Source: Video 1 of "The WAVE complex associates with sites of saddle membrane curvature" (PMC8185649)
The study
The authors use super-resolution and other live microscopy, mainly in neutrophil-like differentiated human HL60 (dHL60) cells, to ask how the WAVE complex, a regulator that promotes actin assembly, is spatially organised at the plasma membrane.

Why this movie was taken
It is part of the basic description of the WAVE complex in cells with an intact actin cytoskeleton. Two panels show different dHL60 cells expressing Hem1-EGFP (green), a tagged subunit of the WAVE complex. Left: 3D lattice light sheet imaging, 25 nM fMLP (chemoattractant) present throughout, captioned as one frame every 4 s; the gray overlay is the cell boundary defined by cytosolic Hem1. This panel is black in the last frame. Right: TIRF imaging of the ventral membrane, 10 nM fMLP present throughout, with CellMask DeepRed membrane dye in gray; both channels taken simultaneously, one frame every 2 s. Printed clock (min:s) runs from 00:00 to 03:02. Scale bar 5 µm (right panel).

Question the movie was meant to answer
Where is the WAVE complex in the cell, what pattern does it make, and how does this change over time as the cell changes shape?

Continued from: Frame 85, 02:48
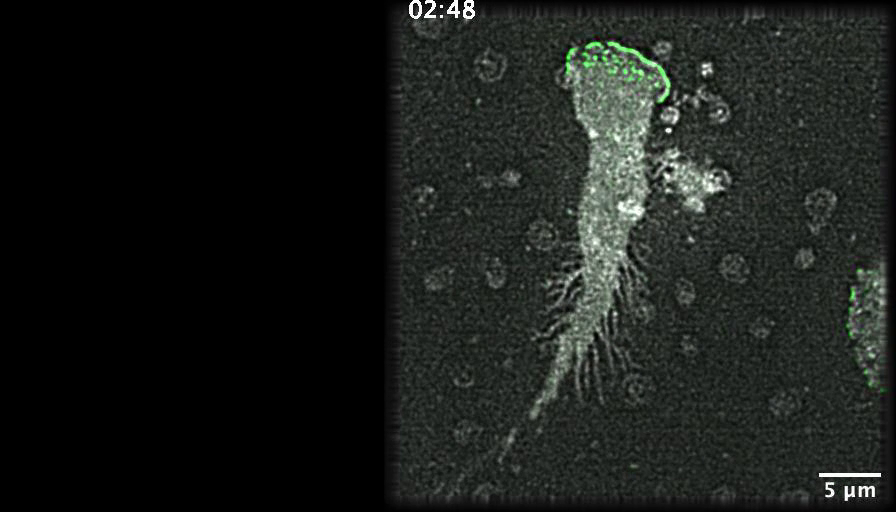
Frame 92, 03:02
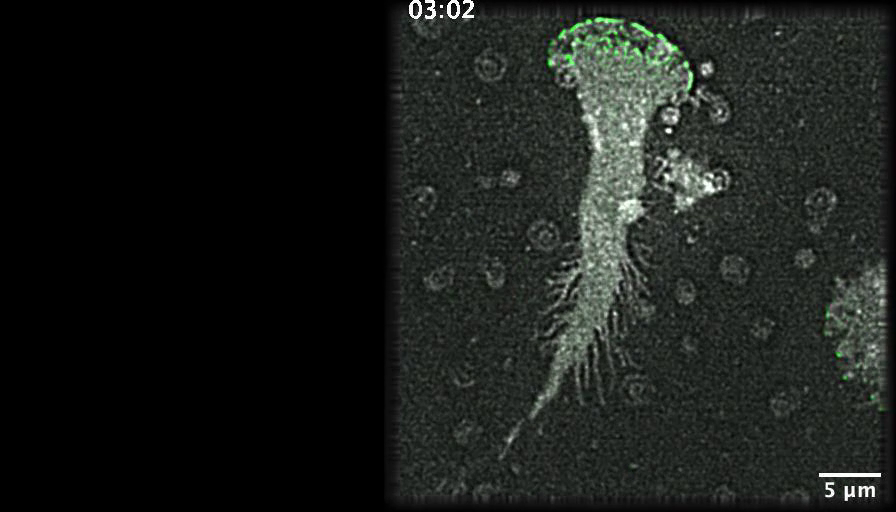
WAVE in the TIRF cell first joins into its longest continuous line and then breaks up again, as the lamellipodium fans out to both sides and advances at its fastest. From 02:48 to 03:02 the front gains about 2 µm, roughly 8 µm per minute, and widens from roughly 8.5 to 12 µm. At 02:52–02:54 Hem1 runs almost unbroken along the front and around the deposit-side corner. From about 02:56 that side breaks into dashes and a short corner bar, while Hem1 lengthens around the opposite corner. Expansion goes on through both phases, so a smooth line is not required for protrusion.

A band of Hem1 segments behind the edge is now separated from the rim by a gap with less membrane signal, probably where the sheet arches off the glass. The front covers small membrane patches at both shoulders, which weakens general contact inhibition.

The neck narrows and the distal tail strands disappear, but the flank fibres barely move, so the cell keeps stretching, its rear without enriched Hem1. The second cell advances about 2 µm with only scattered Hem1 spots along its edge.

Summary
The WAVE complex directs branched actin assembly through Arp2/3, so its position marks where these cells can build sheets. Hem1 reports where WAVE is, not its activity; actin was not imaged.

In the lattice light sheet cell (own clock), Hem1 ran in strips along rims and crests. One long strip led a spreading sheet at 00:56–01:00, then broke up as that sheet folded. By 01:32 WAVE lay in many short bars on smaller ridges. Some sheets that lost Hem1 shrank or lowered.

The TIRF cell kept a single front and advanced roughly 17–20 µm in three minutes, at about 5–8 µm per minute with no real pause. Its Hem1 line repeatedly fragmented and re-formed within seconds: spots by 00:10, a smooth arc by 01:08, pieces by 01:20, scallops at 01:52–02:00. WAVE then favoured the shoulder away from the membrane deposit (02:12–02:20), shifted back (02:36–02:48), ran almost unbroken along the front (02:52), and finally spread in dashes around a fan nearly 12 µm wide (03:02). The rear stayed Hem1-poor and lagged, so the cell stretched. Rapid local turnover thus coexisted with lasting polarity and nearly steady protrusion.

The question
WAVE concentrates at protruding edges, in linear strips along sheet rims and crests (lattice panel 00:00, 01:00) and in broken or smooth lines at the ventral leading edge, with shorter segments up to about 3 µm behind (TIRF 00:00, 00:30, 00:46). It lacks visible enrichment in the TIRF cell's rear, tail and fibres. Over seconds the strips lengthen, fragment and move as ridges fold, spread or withdraw (lattice 01:00 versus 01:32; TIRF 02:00 versus 03:02).

The movie answers location and the changing pattern clearly at this scale, but only partly overall. It shows one cell per method, apart from a late second cell, cannot establish whether WAVE causes the shape changes or follows them, and reveals no organisation within the strips.

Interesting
1. The TIRF cell carries a second band of Hem1 behind its front, which keeps pace about 1–1.5 µm back (00:38–00:48) and re-forms later (01:08). It is not simply left behind. In HL-60 cells, WAVE lines under the cell travel forward with lines of close contact, read as edges of separate sheets touching the glass (PMC5614560); the same is likely but unproven here. Simultaneous Hem1, actin and membrane-height imaging, with photobleaching of the band, would test this.

2. Hem1 wrapped around a small particle fixed to the glass (01:56–02:02), then left by 02:08 without visible uptake. WAVE may briefly follow membrane bent around obstacles. Confidence is low to moderate: this is one uncontrolled encounter, and the particle's dark surround predates the cell. In other work, WAVE enriched only transiently at some bead-induced invaginations, where WASP persisted (PMC8719638). Beads or ridges of defined curvature, with and without adhesive coatings, would separate shape from contact signalling.

3. The front outran the rear, elongating the cell while flank fibres stayed nearly fixed (02:00, 03:02). Stretching is certain; weak rear contraction or strong adhesion is a guess. Inhibiting myosin II or integrins, with traction-force imaging, would distinguish them.

